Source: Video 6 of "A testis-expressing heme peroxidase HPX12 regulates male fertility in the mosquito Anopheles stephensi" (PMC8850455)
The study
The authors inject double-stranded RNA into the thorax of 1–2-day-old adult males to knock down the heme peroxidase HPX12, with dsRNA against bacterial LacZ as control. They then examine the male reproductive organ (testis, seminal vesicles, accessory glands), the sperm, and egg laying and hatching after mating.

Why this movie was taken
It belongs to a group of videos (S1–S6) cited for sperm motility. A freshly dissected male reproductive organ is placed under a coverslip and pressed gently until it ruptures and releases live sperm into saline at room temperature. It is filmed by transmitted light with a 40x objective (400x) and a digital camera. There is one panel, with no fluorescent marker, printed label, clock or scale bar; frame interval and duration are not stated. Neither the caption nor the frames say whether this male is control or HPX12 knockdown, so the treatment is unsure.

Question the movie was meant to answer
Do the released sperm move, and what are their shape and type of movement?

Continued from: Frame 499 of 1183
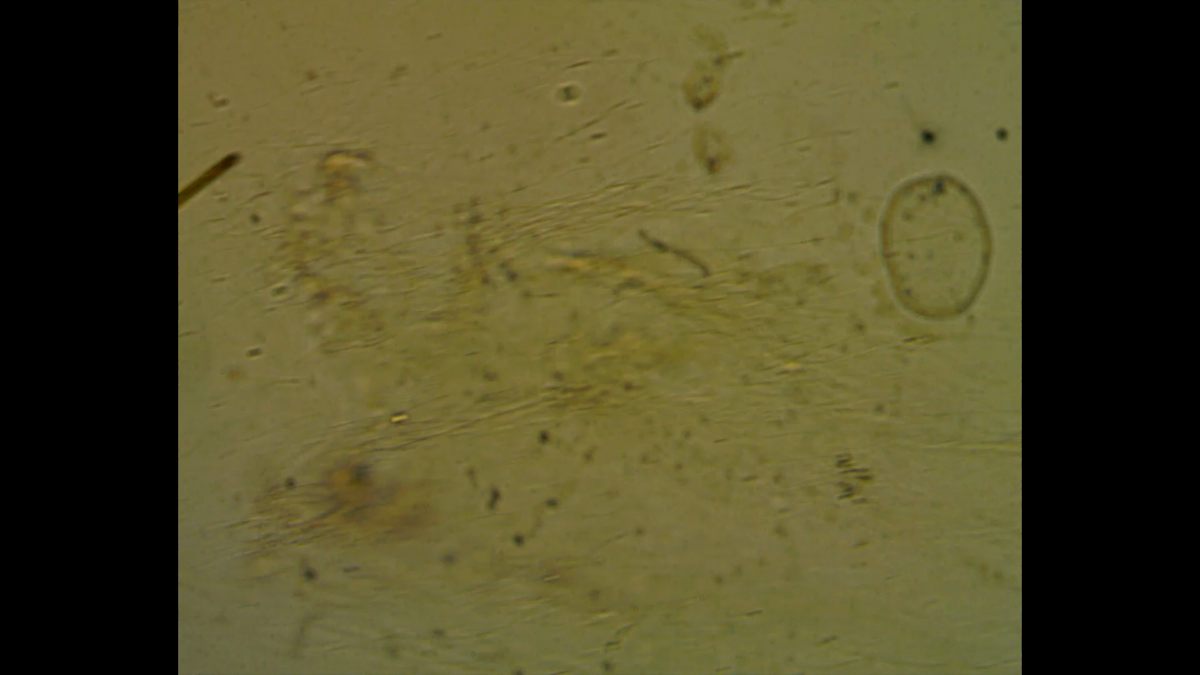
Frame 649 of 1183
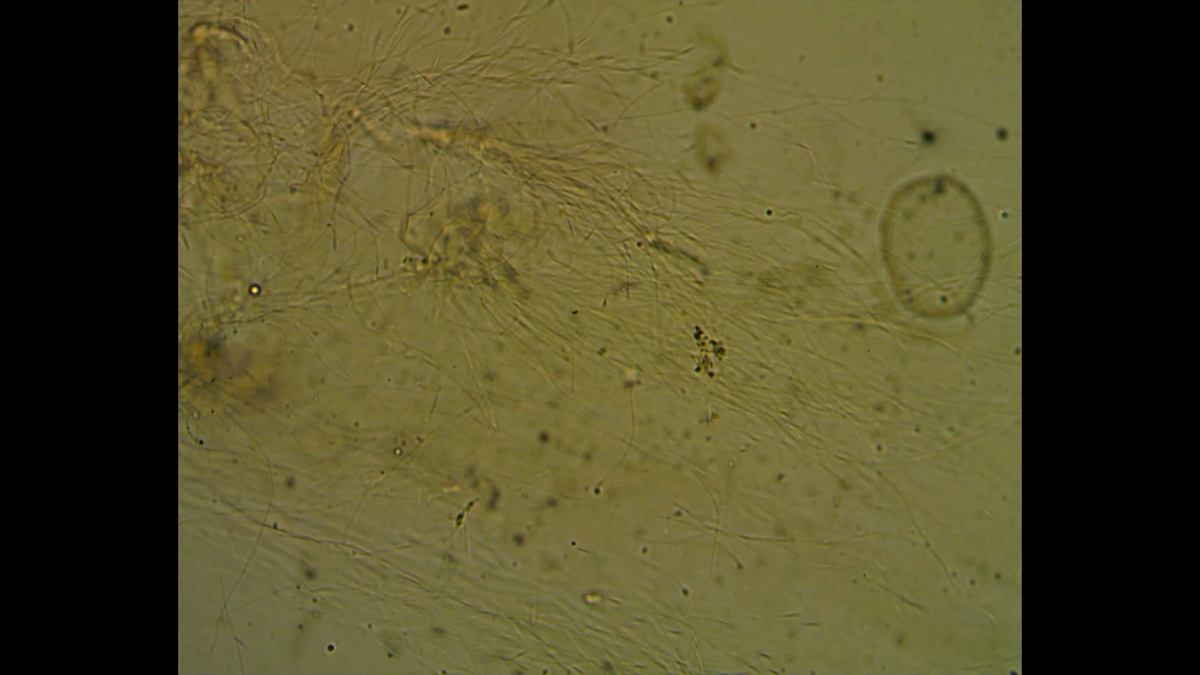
The sperm are carried back and forth with the torn organ and return to much the same arrangement, so they are still not visibly swimming. Through several moves and pauses, the forked tissue strand, the dark granule cluster and a small bubble keep their spacing, and the main sperm bundles and the loop beside the central tissue return with similar courses. These clearly updated views support quiescence more strongly than a possibly held picture, though they compare isolated moments and could miss small beats or a bend that returns to the same shape.

The crossing tails also reappear, confirming that the earlier parallel streaks were blur. From the torn strand the sperm fan out, crowded near the tissue and splitting into long single threads farther away. That pattern suggests a bundle pushed out by pressure, its cells still held by tangling or adhesion. The tails look long and slender, so no gross breakage is evident, but intact shape does not show that the axoneme works.

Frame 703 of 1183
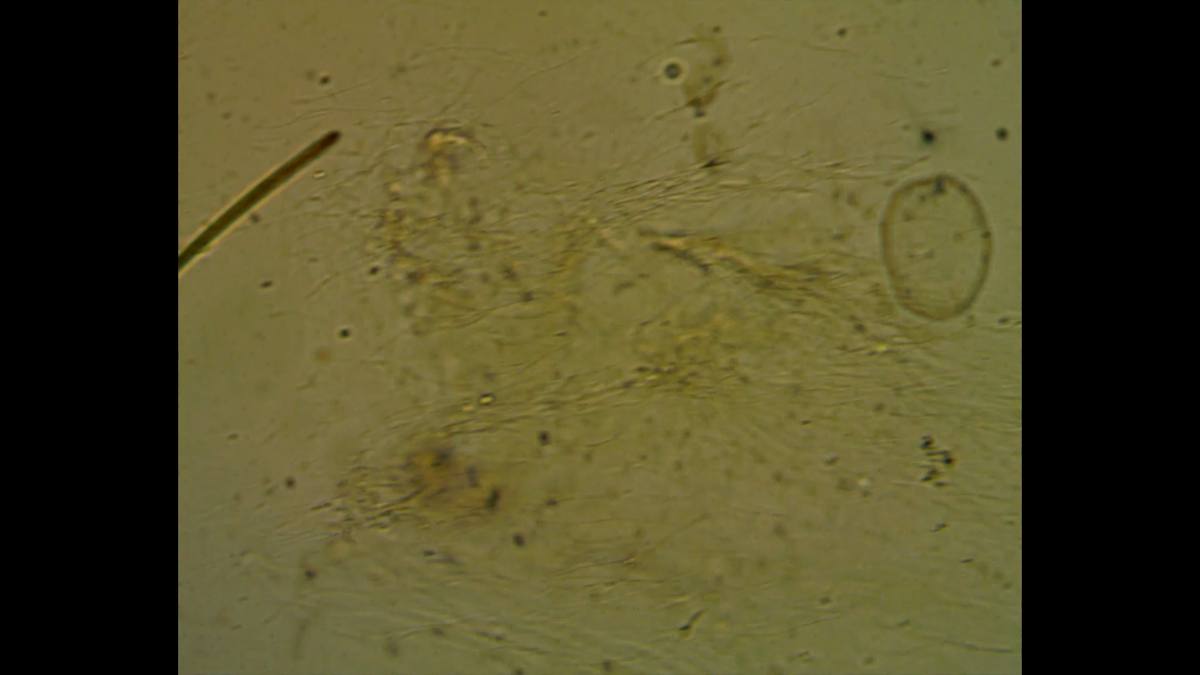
The sperm still show no swimming; they are carried with the ruptured organ, first toward one side, then, after a brief pause, nearly at right angles. The forked strand, granule cluster and small bubble keep almost the same spacing throughout. At the pause, the tails crossing around the strand and the loop beside the central tissue reappear with much the same courses as before. That further updated view adds modestly to the case for quiescence, though small or brief beats could fall between such views.

The apparent alignment of the tails turns with the direction of travel: tails lying along each move stay visible while the others smear out. No cell could be reorienting so quickly, so this confirms blur. The bristle has come back beside the tissue, and the seemingly empty saline between them is probably also blur, since loose tails and heads lay there earlier. It should not be read as sperm having left. The cause of quiescence remains open.

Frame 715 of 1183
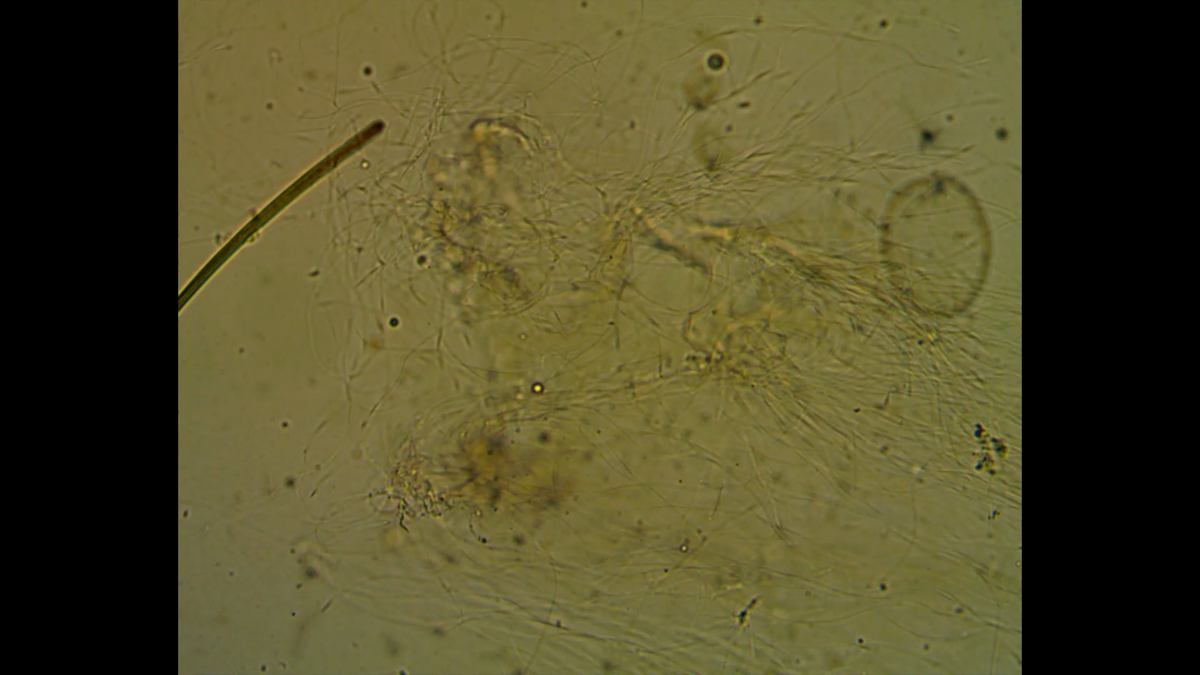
The sperm beside the bristle never left: as the preparation slows and comes to rest, their long tails and short, dark, probable heads reappear in the apparently empty saline, confirming that the gap was blur. Tissue, bristle, bubble and granule cluster all shift the same way by similar amounts while the oval ring stays fixed, so the cells are still being carried rather than swimming.

The returning fringe includes the V-shaped crossing of head-like rods and the thread from the small tinted particle, much as before the moves. Freely beating tails would be unlikely to regain this arrangement, so this updated view strengthens the case for quiescence more than a held picture could. Survival of the loose crossings also suggests that the moves caused little shear through the saline, or that adhesion holds the cells.

Parts of the move repeat unchanged, and only the last view is crisp, so small or brief beats remain untested. The tails look slender and continuous, without obvious gross damage.

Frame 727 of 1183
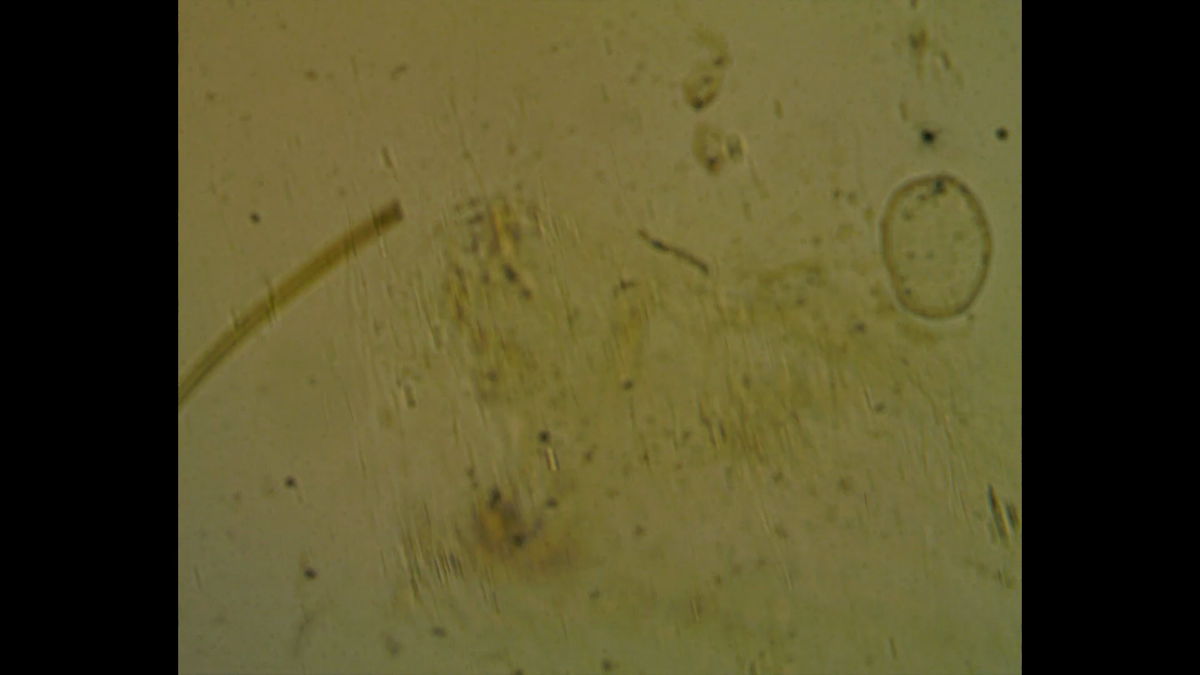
The sperm keep their form while the preparation rests, then are carried off with the torn organ as it is moved again; neither phase shows swimming. Through the pause, the loose tails beside the bristle, the V-shaped crossing of probable heads and the thread from the tinted particle hold their bends and angles. This agrees with axonemal quiescence but adds little, because the pause is short and its nearly identical views may include held frames.

At the end, bristle, bubbles, granule cluster and sperm all jump the same way by similar distances. Only tails lying roughly along that movement survive as streaks, so the emptied-looking saline is blur again, not sperm leaving or realigning, and beating cannot be judged.

One correction: an apparent arm of the forked strand in the previous view is the dark rod that stays fixed with the oval ring, so that arm is probably optical dirt and should not serve as a tissue landmark.

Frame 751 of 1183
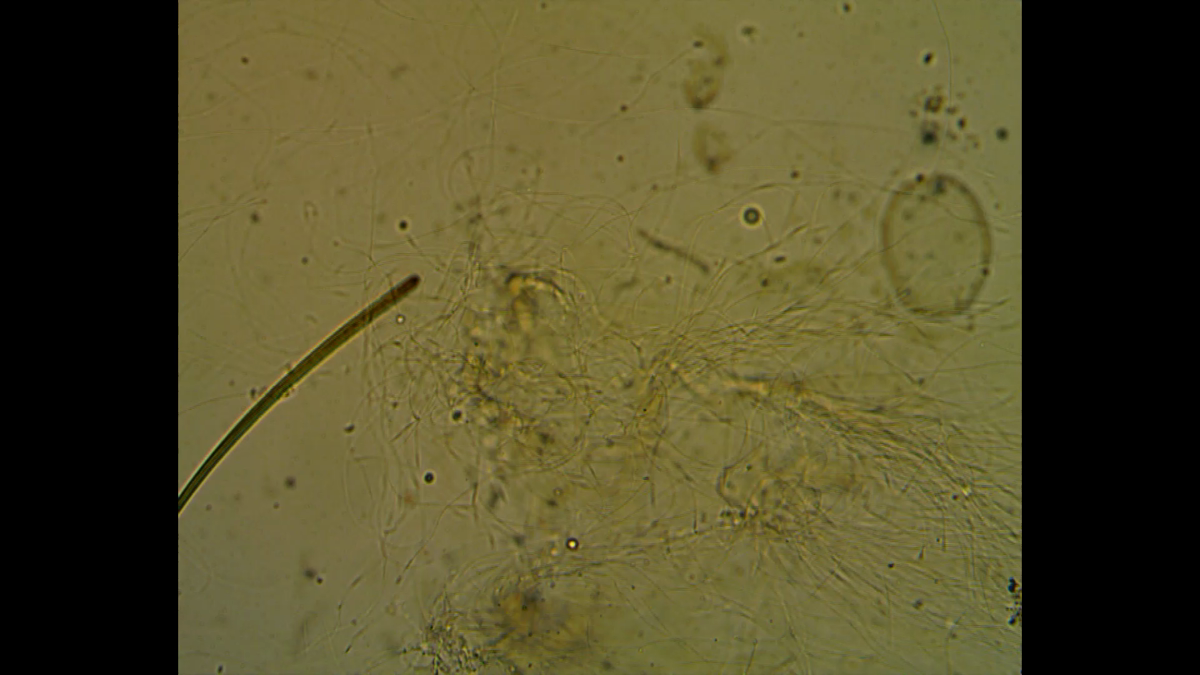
The sperm settle back into their previous arrangement as the preparation slows and stops, with no sign of swimming. Bristle, bubbles, granule cluster and sperm all shift the same way, in steps that shrink to nothing. The loose tails then stop with the tissue instead of drifting on. In so thin a film viscosity outweighs inertia, so saline and cells probably stop together with the slide.

Once at rest, the fringe beside the bristle, including the thread from the tinted particle, keeps its bends. The recovered arrangement again favours axonemal quiescence, but the final rest is brief and so nearly unchanged that held frames are possible.

The sharp view shows how the sperm are organised: dense bundles converge on the torn strand and fan outward, while single, very long tails arc through the saline above the tissue, one curling into a wide loop. These outlying tails look smooth and uncrowded, so tangling explains their stillness less well, though adhesion to glass or lack of activation could. HPX12 status remains undecided.

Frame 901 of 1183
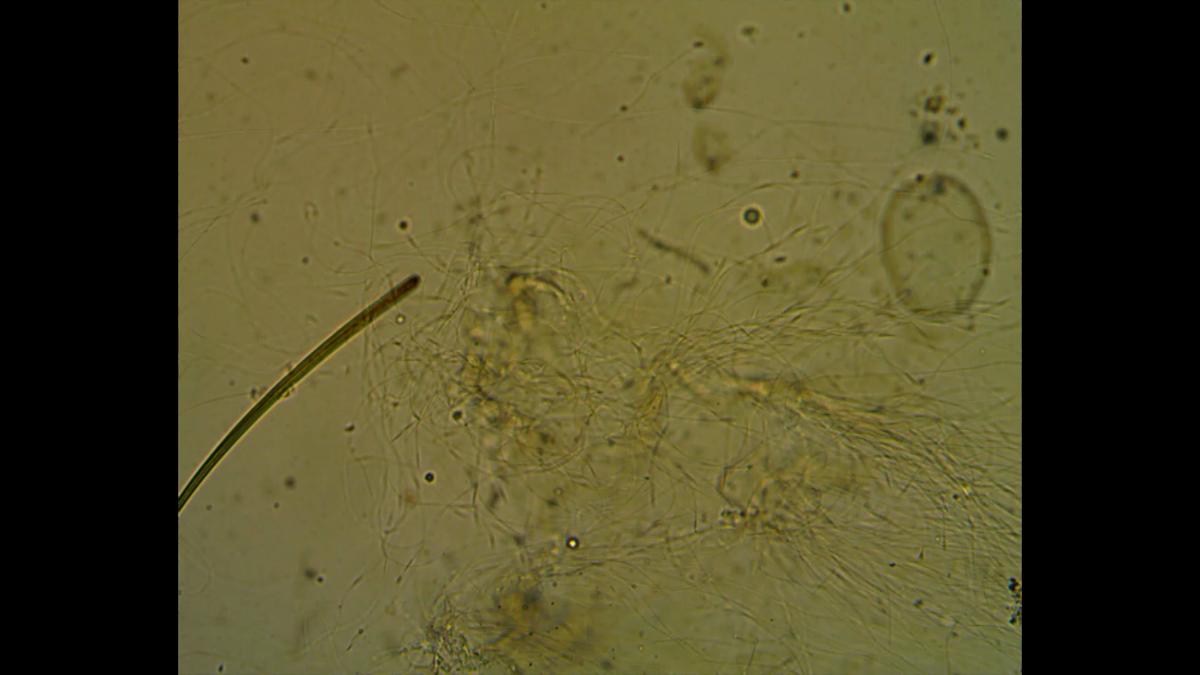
Almost all the sperm remain quiescent through this longer rest. The loose tails and probable heads beside the bristle, the wide loop above the tissue and the bundles fanning from the torn strand keep their bends and crossings at every moment compared. Independently beating sperm would not be expected to show the same bends every time, so chance timing is a poor explanation for so many unchanged tails.

One long, isolated tail near the oval ring is the exception: it creeps sideways by a few tail widths, one way and without reversing, carrying its kink with it. Small particles jiggle in place without net drift, probably by Brownian motion. These changes show that the recording is live, so repeated pictures do not explain the stillness, and that nothing is drawing the sperm outward together. The creep resembles this tail's earlier drift after a move, so slow relaxation or weak local flow is more likely than beating.

Activated *Culex* sperm show a double wave, a shallow short wave riding on a large long one, and a helical wave [PMC9934393]. Sustained large waves should be visible in the isolated tails here, but a shallow wave might escape notice. The fanned bundles look coherent rather than dispersing, as expected for passive cells after release. Lack of activation, handling and HPX12 loss all remain possible causes.

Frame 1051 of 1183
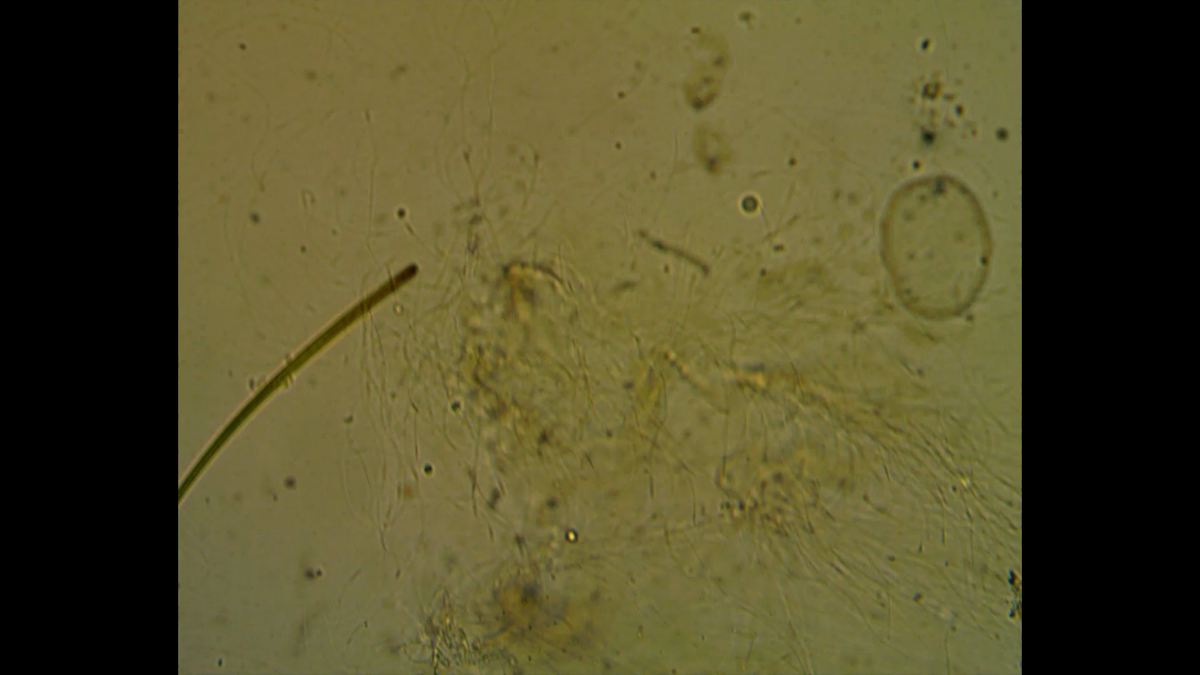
The sperm stay quiescent through most of this interval, then are carried off passively when the preparation starts to move again at its end. During the rest, the V-shaped crossing of probable heads, the thread from the tinted particle and the fanned bundles keep their bends. The isolated tail near the oval ring still creeps the same way, now more slowly, and never swings back. A decelerating, one-way shift is what slow relaxation would produce and an axonemal beat would not.

At the end, bristle, tissue, bubbles and sperm all shift the same way while the oval ring stays fixed. Tails lying along that movement survive, whereas the loops, the V-shaped crossing and much of the bundle crossing the torn strand smear out. That is blur again, so the thinner fringe does not mean sperm left, straightened or realigned.

Structures at one end of the view have moved roughly twice as far as those at the other. As with the uneven shifts at frame 493, the camera probably read the picture row by row during the move, so this should not be taken as tissue stretching or saline flow.

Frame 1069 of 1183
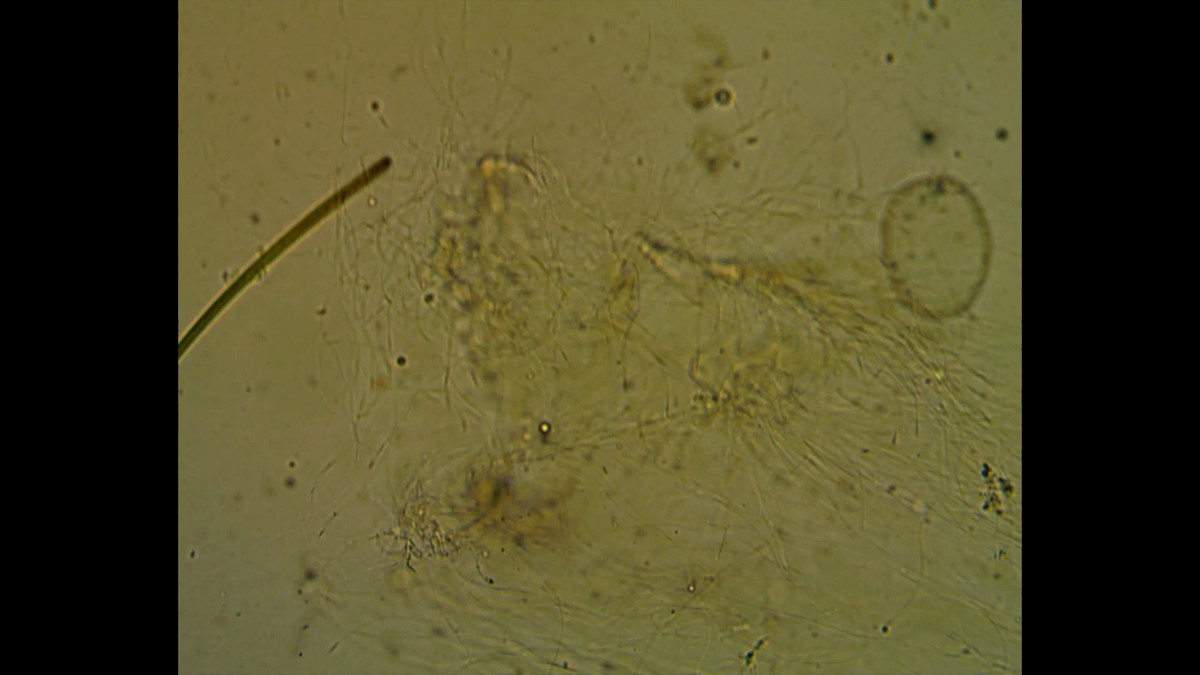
The sperm are carried along with the ruptured organ once more and regain their arrangement when the view sharpens, with no sign of swimming. Bristle, bubbles and tissue travel together in successively larger steps; the apparent pause after the first small step is only one held picture, not a rest. The loose fringe smears, then the thread from the tinted particle, the crossing of probable heads beside it and the bundles at the torn strand return with similar courses. This further updated view modestly supports quiescence, though small beats could be missed.

The move brings back into view the broad stream of long, roughly parallel tails below the tissue. These sperm have not visibly scattered into the nearby saline, which fits a passive bundle held by tangling or adhesion better than vigorous swimmers.

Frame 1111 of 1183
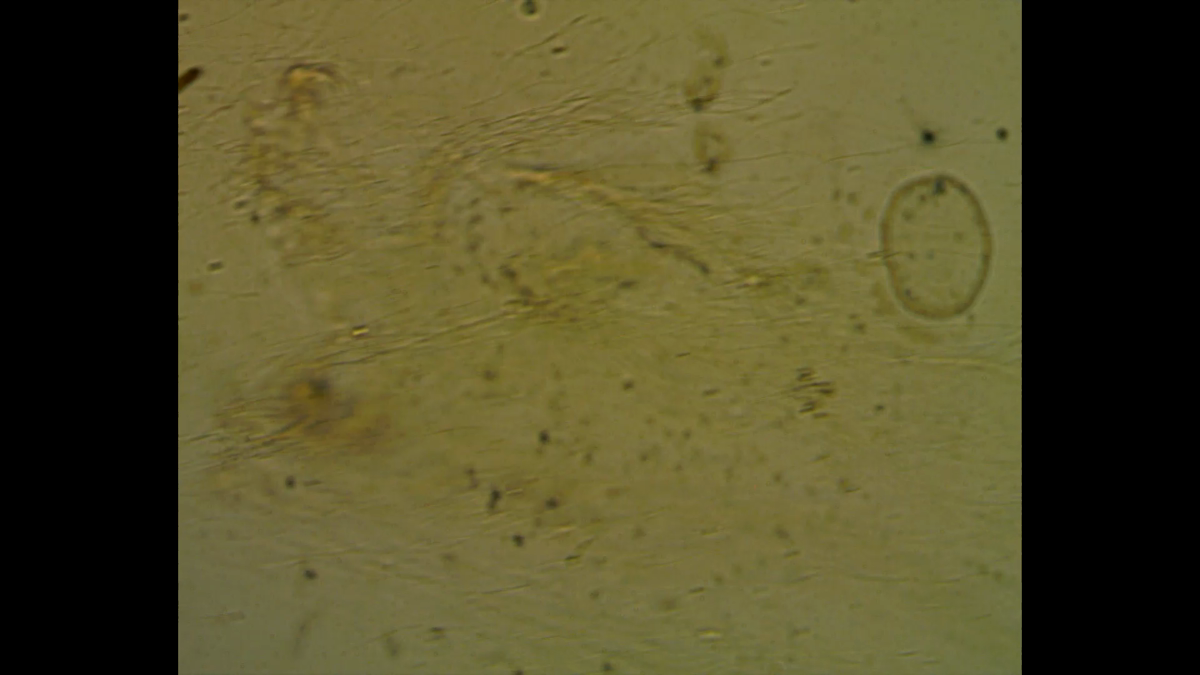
The sperm remain passengers of the ruptured organ, with no visible swimming or beating. The tissue and sperm shift in small steps, slide faster, pause in sharp view, then move off nearly at right angles. Bristle, bubbles, granule cluster and tissue travel by almost the same distance, so the specimen is being moved as a whole.

The pause gives another clearly updated view. The thread from the tinted particle and the long tails beside it return with much the same bends, and the compact knot of fine threads beside the pigmented fragment has not loosened. Vigorous axonemes would be expected to rework such loose crossings and knots, so this modestly supports quiescence, though small or brief beats could be missed.

In the final view, most crossing tails have smeared out and the survivors point along the new travel direction. The sperm have probably neither realigned nor left. Activation state and HPX12 status remain undecided.

